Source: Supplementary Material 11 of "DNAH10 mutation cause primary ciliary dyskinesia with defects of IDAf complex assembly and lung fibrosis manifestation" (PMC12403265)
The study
The authors examine two patients carrying variants in both copies of DNAH10, which encodes an inner-arm dynein heavy chain of motile cilia, and Dnah10 knockout mice, and compare their airway cilia with those of controls.

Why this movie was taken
It is one of the high-speed recordings of cilia. It most likely shows nasal mucous membrane from a 40-day-old mouse, placed in DMEM/F12 in a glass-bottomed dish and filmed through a 100× oil lens at about 200 frames per second, to measure ciliary beat frequency. Which sample it is remains unsure: the file does not say wild type or knockout, and the paper also cites films of nasal mucosa from a patient and a healthy person under the same movie numbers. Single panel, transmitted light, grey scale, no fluorescent marker. No clock or scale bar is visible in the frames supplied; playback speed is not stated.

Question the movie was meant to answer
Do the cilia on this tissue move, and if so how fast, in what pattern and how evenly along the surface?

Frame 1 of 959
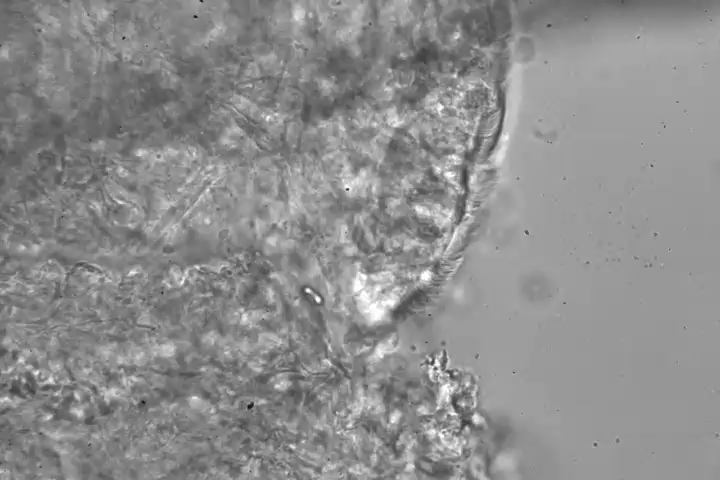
A strip of probable nasal mucosa presents its ciliated epithelium edge-on to the medium, so multiciliated cells line the curved free margin with their apical faces outward. Each such cell normally carries hundreds of motile cilia, here a fine, dense fringe of near-parallel shafts seen by refraction alone; the dark line at their base is probably the apical cell border, where basal bodies anchor. The thick tissue behind is presumably the rest of the epithelium and the underlying connective tissue. The fringe is clearest along the middle and lower margin and stops near a ragged area, perhaps torn tissue or debris.

In healthy airway, ATP-driven dyneins slide neighbouring microtubule doublets, and the axoneme converts sliding into bending. Outer arms largely set beat frequency, whereas inner arms shape the bend. DNAH10 belongs to the two-headed inner arm (I1/f), so its loss could stiffen, distort or stop the beat without removing the cilia. Neighbouring cilia normally beat slightly out of phase, forming waves that move mucus.

At this moment the cilia are present and project outward, leaning similarly within local patches. That shows they were assembled, but one frame cannot distinguish beating from immotile cilia, nor reveal the genotype.

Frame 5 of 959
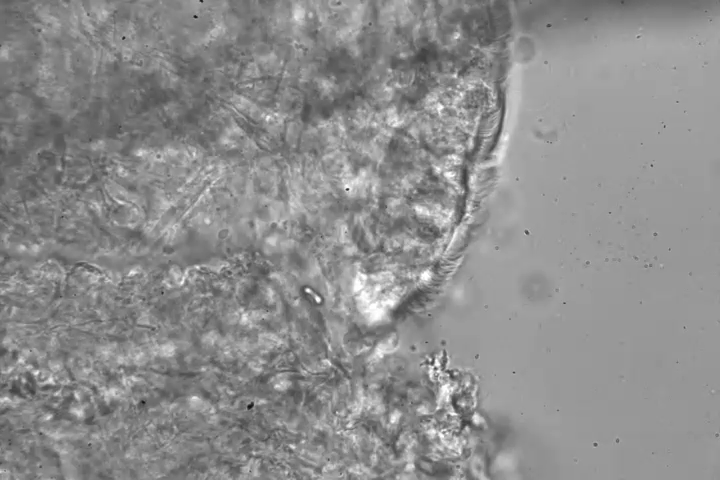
Some cilia on the middle to upper part of the margin are moving, the first sign that their axonemes can bend. A pale bundle that already crossed the fringe as a short band now reaches farther out and hooks at its end, and the cilia beside it shift slightly. The apical border and the tissue behind hold their positions, so drift of the whole sample does not explain the change. The lower tuft keeps nearly the same lean and shows almost no change in its shafts.

If every camera frame was kept at about 200 per second, this interval is roughly 20 ms. Mouse airway cilia in other studies often beat at about 10–20 Hz, so this would be only a fraction of one cycle. Dynein-driven doublet sliding is the probable cause, but medium flow nudging passive cilia could look similar. A small focus change is less likely, since the tissue texture is unaltered. A repeated return stroke is needed to establish beating, its rate or any unevenness between patches.

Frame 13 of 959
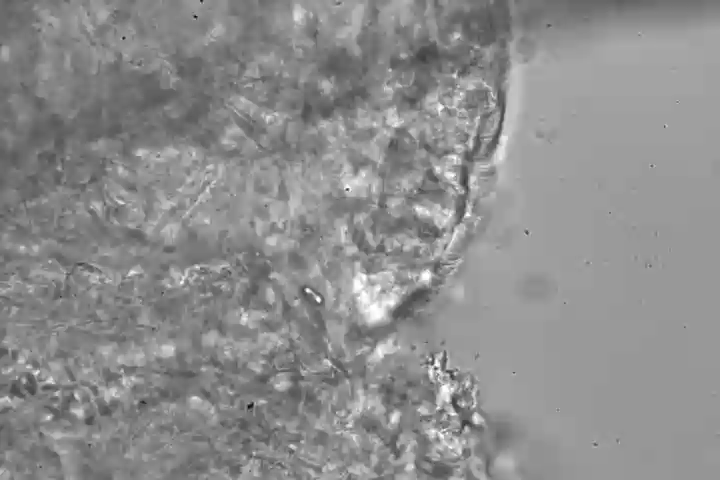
The middle cilia keep moving, slowly and without completing a beat. For the first six frames the still tissue does not change at all, yet the fringe along the middle margin changes markedly, the upper patch with its hooked bundle changes less, and the lower tuft hardly changes. The movement therefore belongs to the cilia, and it is already uneven along the margin. Dynein-driven sliding is the probable cause, although passive displacement by moving medium is not excluded until the cilia are seen to return.

The shafts then become hard to see, but so does fine texture in the stationary tissue. This is video compression, so it shows neither flattening nor loss of cilia. Where shafts remain visible, on the lower-middle margin, they still project outward with a similar lean, and the apical border holds its position.

At about 200 frames per second, eight frames would span roughly 40 ms, or about 0.4–0.8 of a cycle at 10–20 Hz. No cilium is seen to go out and come back in that time, so these cilia may be slower than that, but one partial sweep cannot give a rate.

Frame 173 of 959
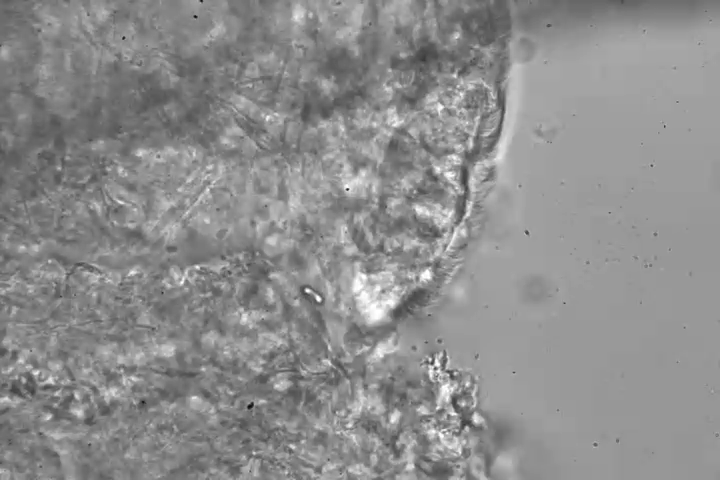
The middle cilia are now clearly beating, slowly and repeatedly. Their bases reach the same bright, leaning state near frame 53 and again near frame 117, about 64 frames or 0.32 s apart at 200 per second, so roughly 3 Hz. About two and a half cycles fit into these 0.8 s. Repeated return while the apical border stays fixed favours axonemes driven by their own dyneins over a passive nudge, and rules out complete immotility here. The rate is well below the 10–20 Hz usual in mouse airway.

The patches do not share one rhythm. The hooked bundle and the cilia above it make a slower swing, with one extreme of the bundle near frame 57, the opposite one near frame 120, and the first approached again by frame 173, so one cycle takes about twice as long. The lower tuft changes shape only gradually and shows no regular cycle.

The fringe keeps its length and coverage, which confirms that the shafts were not lost at frame 13. The abrupt softening within the last few frames also affects the still tissue and is compression, not a stroke. Small blurred bodies beside the margin remain nearly in place, giving no sign of strong flow, although they may be stuck.

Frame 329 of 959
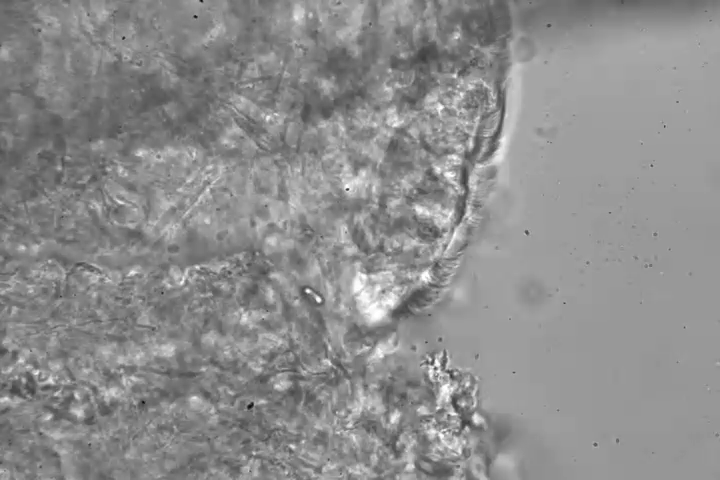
The middle cilia continue to beat at an almost constant slow rate. Three cycles begin near frames 179, 239 and 305, about 60–66 frames apart, or close to 3.2 Hz at 200 per second. So steady a return, beside an apical border and tissue that hold still, strengthens the case for an internal dynein-driven oscillation.

The hooked upper-middle bundle also keeps moving, with extremes near frames 175 and 285, so it still takes roughly twice as long per cycle as its neighbours. Cells only a short distance apart therefore run at different rates.

The lower tuft behaves differently again. Its shafts, fairly straight at frame 173, have become bowed by frame 329 and their tips form a smoother edge, but they drift into this shape over the interval rather than cycling through it. They shift much less along the margin than the other patches do. Such cilia may be stiff, weakly driven or held by mucus, and their bowing alone does not show active beating.

The fringe keeps its length and extent. Blurred bodies beside the margin have barely moved, giving no sign of strong net flow.

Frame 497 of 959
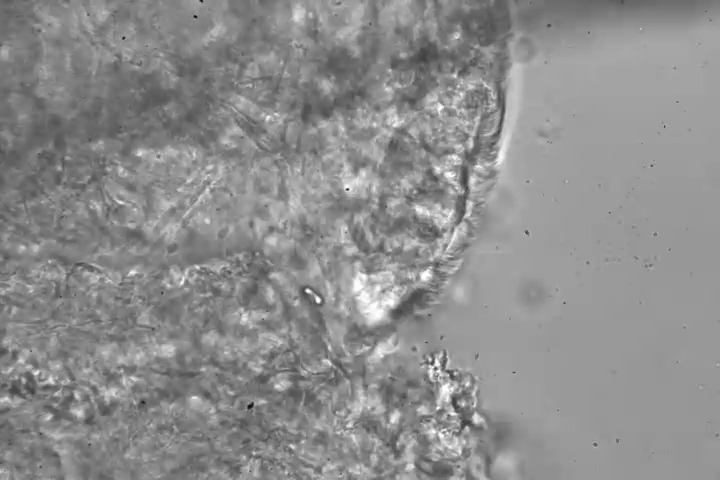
The upper cilia make their widest swing so far. The pale hooked bundle lies as one straight band across the fringe near frame 341, breaks up as the shafts around it splay and fold near frames 401–413, and reforms by about frame 431. This is bending within the fringe, because the apical border beneath does not move. The cycle takes about 125 frames here, or 0.6 s at 200 per second.

The middle cilia keep to their faster rhythm, with cycles starting near frames 371, 429 and 495, 58–66 frames apart. The two patches therefore stay active together but at about a 2:1 ratio of rates, which argues against a shared cause such as shaking or pulsing of the medium. Dynein-driven sliding, set differently in each cell, is the more likely explanation.

The lower tuft has changed from bowed to a more ragged shape since frame 329, again gradually and without a regular return. The sudden softening a few frames before the end affects the still tissue too, so it is not a stroke.

The fringe keeps its length and extent over these 0.8 s, so neither shedding nor lasting disarray is apparent. Motility alone does not settle genotype, because loss of one inner-arm type could leave a weaker beat.

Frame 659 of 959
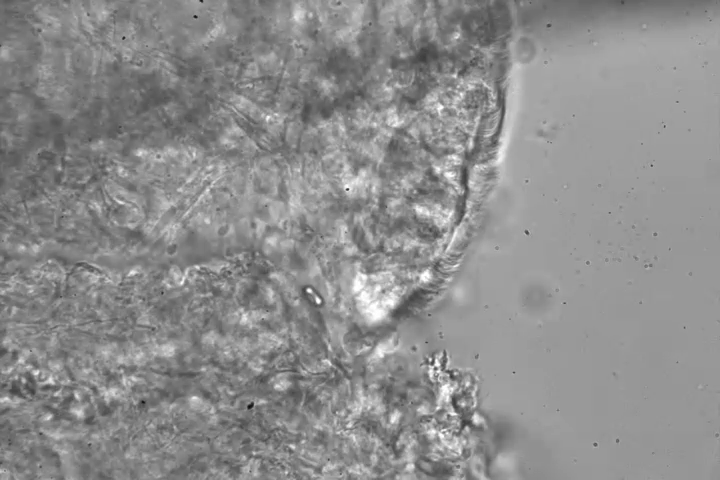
Both beating patches carry on unchanged. The middle cilia begin cycles near frames 553 and 609, still 56–58 frames apart, or about 3.5 Hz at 200 per second. The hooked bundle reaches the same extreme near frames 540 and 647, so it remains about half as fast. Persistence of two separate rhythms after more than 3 s suggests that the axonemes are still supplied with ATP and that the difference belongs to the cells or their local load, not to a passing disturbance.

Along the outer part of the middle fringe, the cilia sweep toward the lower tuft more slowly than they return. That asymmetry is what a beat with two unlike strokes would give, although a bend travelling from cilium to cilium would look similar from the side.

The lower tuft is bowed again, with a smoother edge than at frame 497. It has now bowed, straightened and bowed at irregular intervals, so some weak bending is plausible, but it follows neither neighbouring rhythm.

The fringe keeps its length, coverage and patchwise lean. Slow beating could reflect a dynein defect, but cooling, damage or mucus could also slow healthy cilia.

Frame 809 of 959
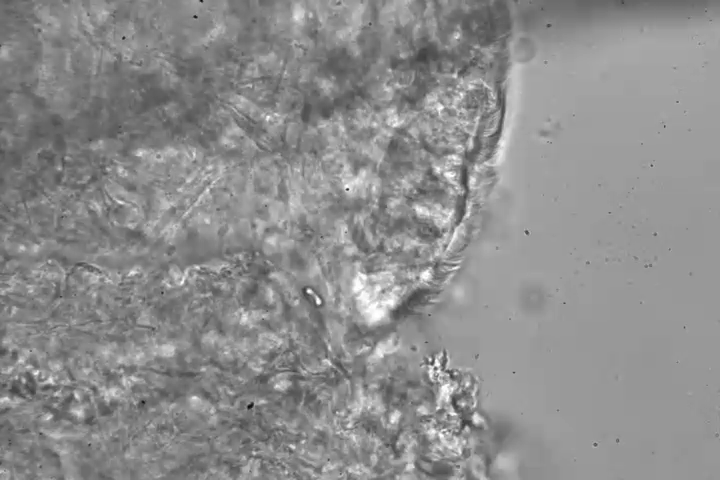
The middle cilia complete about two and a half more beats, with cycles starting near frames 669, 731 and 791. Spacing of 60–62 frames gives about 3.3 Hz at 200 per second. Followed through one cycle, the outer shafts are drawn up toward the hooked bundle near frame 671, reach toward the lower tuft by about frame 701, and lie up against the border again near frame 731. This out-and-back movement over a still apical border is best explained by active axonemal bending.

The hooked bundle turns near frame 745, roughly 100 frames after its previous extreme, so its slower rhythm persists with some variation from cycle to cycle.

The lower tuft holds nearly the same shape throughout the last 60 ms. The softening and ragged look that come and go there also affect the still tissue, so they do not amount to a fast beat.

Over the 0.75 s since frame 659, the fringe keeps its length and coverage, so the tissue's state is unchanged. The rate is a fraction of the 14 Hz average measured in mouse airway at room temperature [PMC9178357]. Fewer strokes per second would weaken mucus transport even if each stroke were normal.

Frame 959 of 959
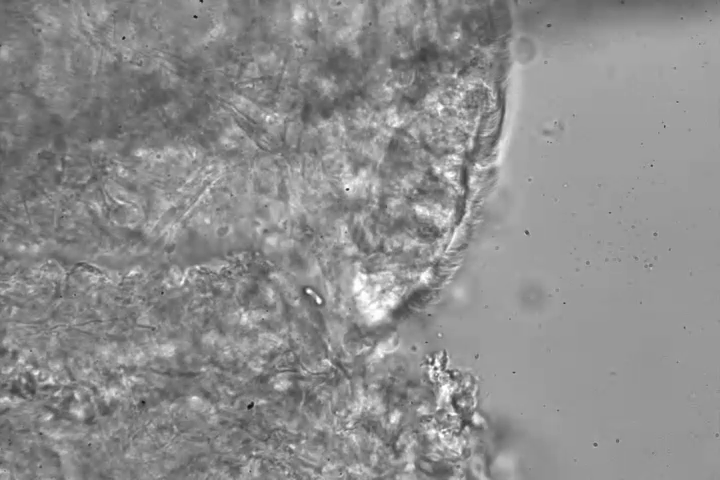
The cilia are still beating in the last frames, nearly 5 s into the recording at 200 frames per second, so their axonemes probably stay supplied with ATP. The middle patch begins cycles near frames 859 and 907, and its average since the start remains about 61 frames, or 3.3 Hz. The interval before frame 859 is longer and the next one shorter, so the rhythm is steady on average but not perfectly regular. The upper hooked bundle passes another extreme near frame 885, in keeping with its slower cycle of about 120 frames.

The lower tuft still shows no cycle of its own. Its shafts change shape a little over the whole interval, while the ragged edges that appear within the final 60 ms accompany softening and streaking of the still tissue and do not mark strokes.

A small body comes into view beside the ragged tissue near frame 863 and then hardly moves for about half a second, so there is no traceable flow there. The cilia are motile, slow and uneven from patch to patch. How much fluid they transport, and whether any DNAH10 defect is present, the movie cannot show.

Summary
Multiciliated cells line this strip of probable nasal mucosa and carry cilia that beat slowly throughout. In healthy airway, dyneins slide axonemal doublets, the axoneme turns sliding into bending, and coordinated cilia propel mucus. Here the fringe kept its position, coverage and approximate length from frame 1 to frame 959, about 4.8 s if all frames were taken at 200 per second. The softened detail that recurs every 12 frames or so also affects still tissue, so it is compression, not ciliary loss or a stroke.

Three stretches of the margin behave differently. The middle cilia return to the same state 15 times, on average every 61 frames (standard deviation 5). The hooked upper-middle bundle and the cilia above it cycle about every 120 frames. The lower tuft changes shape slowly and shows no repeating cycle. The apical border and tissue stay fixed, so these rhythms favour dynein-driven beating over drift or passive sway.

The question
The cilia move, slowly and unevenly. At 200 frames per second the middle patch beats at about 3.3 Hz, the upper patch at about 1.7 Hz, and the lower tuft has no measurable beat. Mouse airway cilia in another study averaged 14 Hz at room temperature and 19 Hz at 37 °C [PMC9178357]. The companion film, Supplementary Material 10, has the same number of frames and shows some of the same fixed dust spots, so it probably comes from the same set-up. Its cilia cycle every 9–27 frames, about 7–22 Hz on the same clock, which makes the slowness here less likely to come from added frames. In pattern, the middle cilia sweep toward the lower tuft for roughly 60% of the cycle and return faster; which is the power stroke, and whether a metachronal wave runs along the margin, stays unresolved. The slow beat would fit the knockout, but neither file names its genotype, and temperature, tissue damage or mucus could also slow cilia.

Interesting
First, the upper patch runs at about half the rate of its neighbours in every third of the recording. Cells may differ in dynein activity, ATP or mechanical load, or the slower cilia may complete a stroke only on every second push from those beside them. Confidence is high for the difference, low for its cause. Spectra for each cell, in uncompressed recordings at several focal planes, would test it.

Second, the slowing is larger than loss of one inner-arm type might predict. Outer arms largely set frequency, while I1/f, which contains DNAH10, mainly shapes the waveform [PMC11656769, PMC9932082]; in a patient with a CFAP57 defect affecting a subset of inner arms, frequency fell only from about 17 to 11 Hz and many cilia beat symmetrically [PMC7444499]. If this is the knockout, other dyneins may also be lost or the tissue may be in poor condition. Confidence is low. Staining for other arms, with wild-type and knockout tissue filmed at matched temperature, would test this.

Third, particles beside the fringe show little net flow. Many specks are fixed, and the few free ones near the margin shift less than half the fringe depth in about 5 s, whereas some in the companion film travel one or two fringe depths within about 2 s. Slow, poorly matched patches could explain weak transport, but focus and particle depth differ. Confidence is moderate for the contrast, low for its cause. Tracking added beads in both tissues would separate motility from transport.

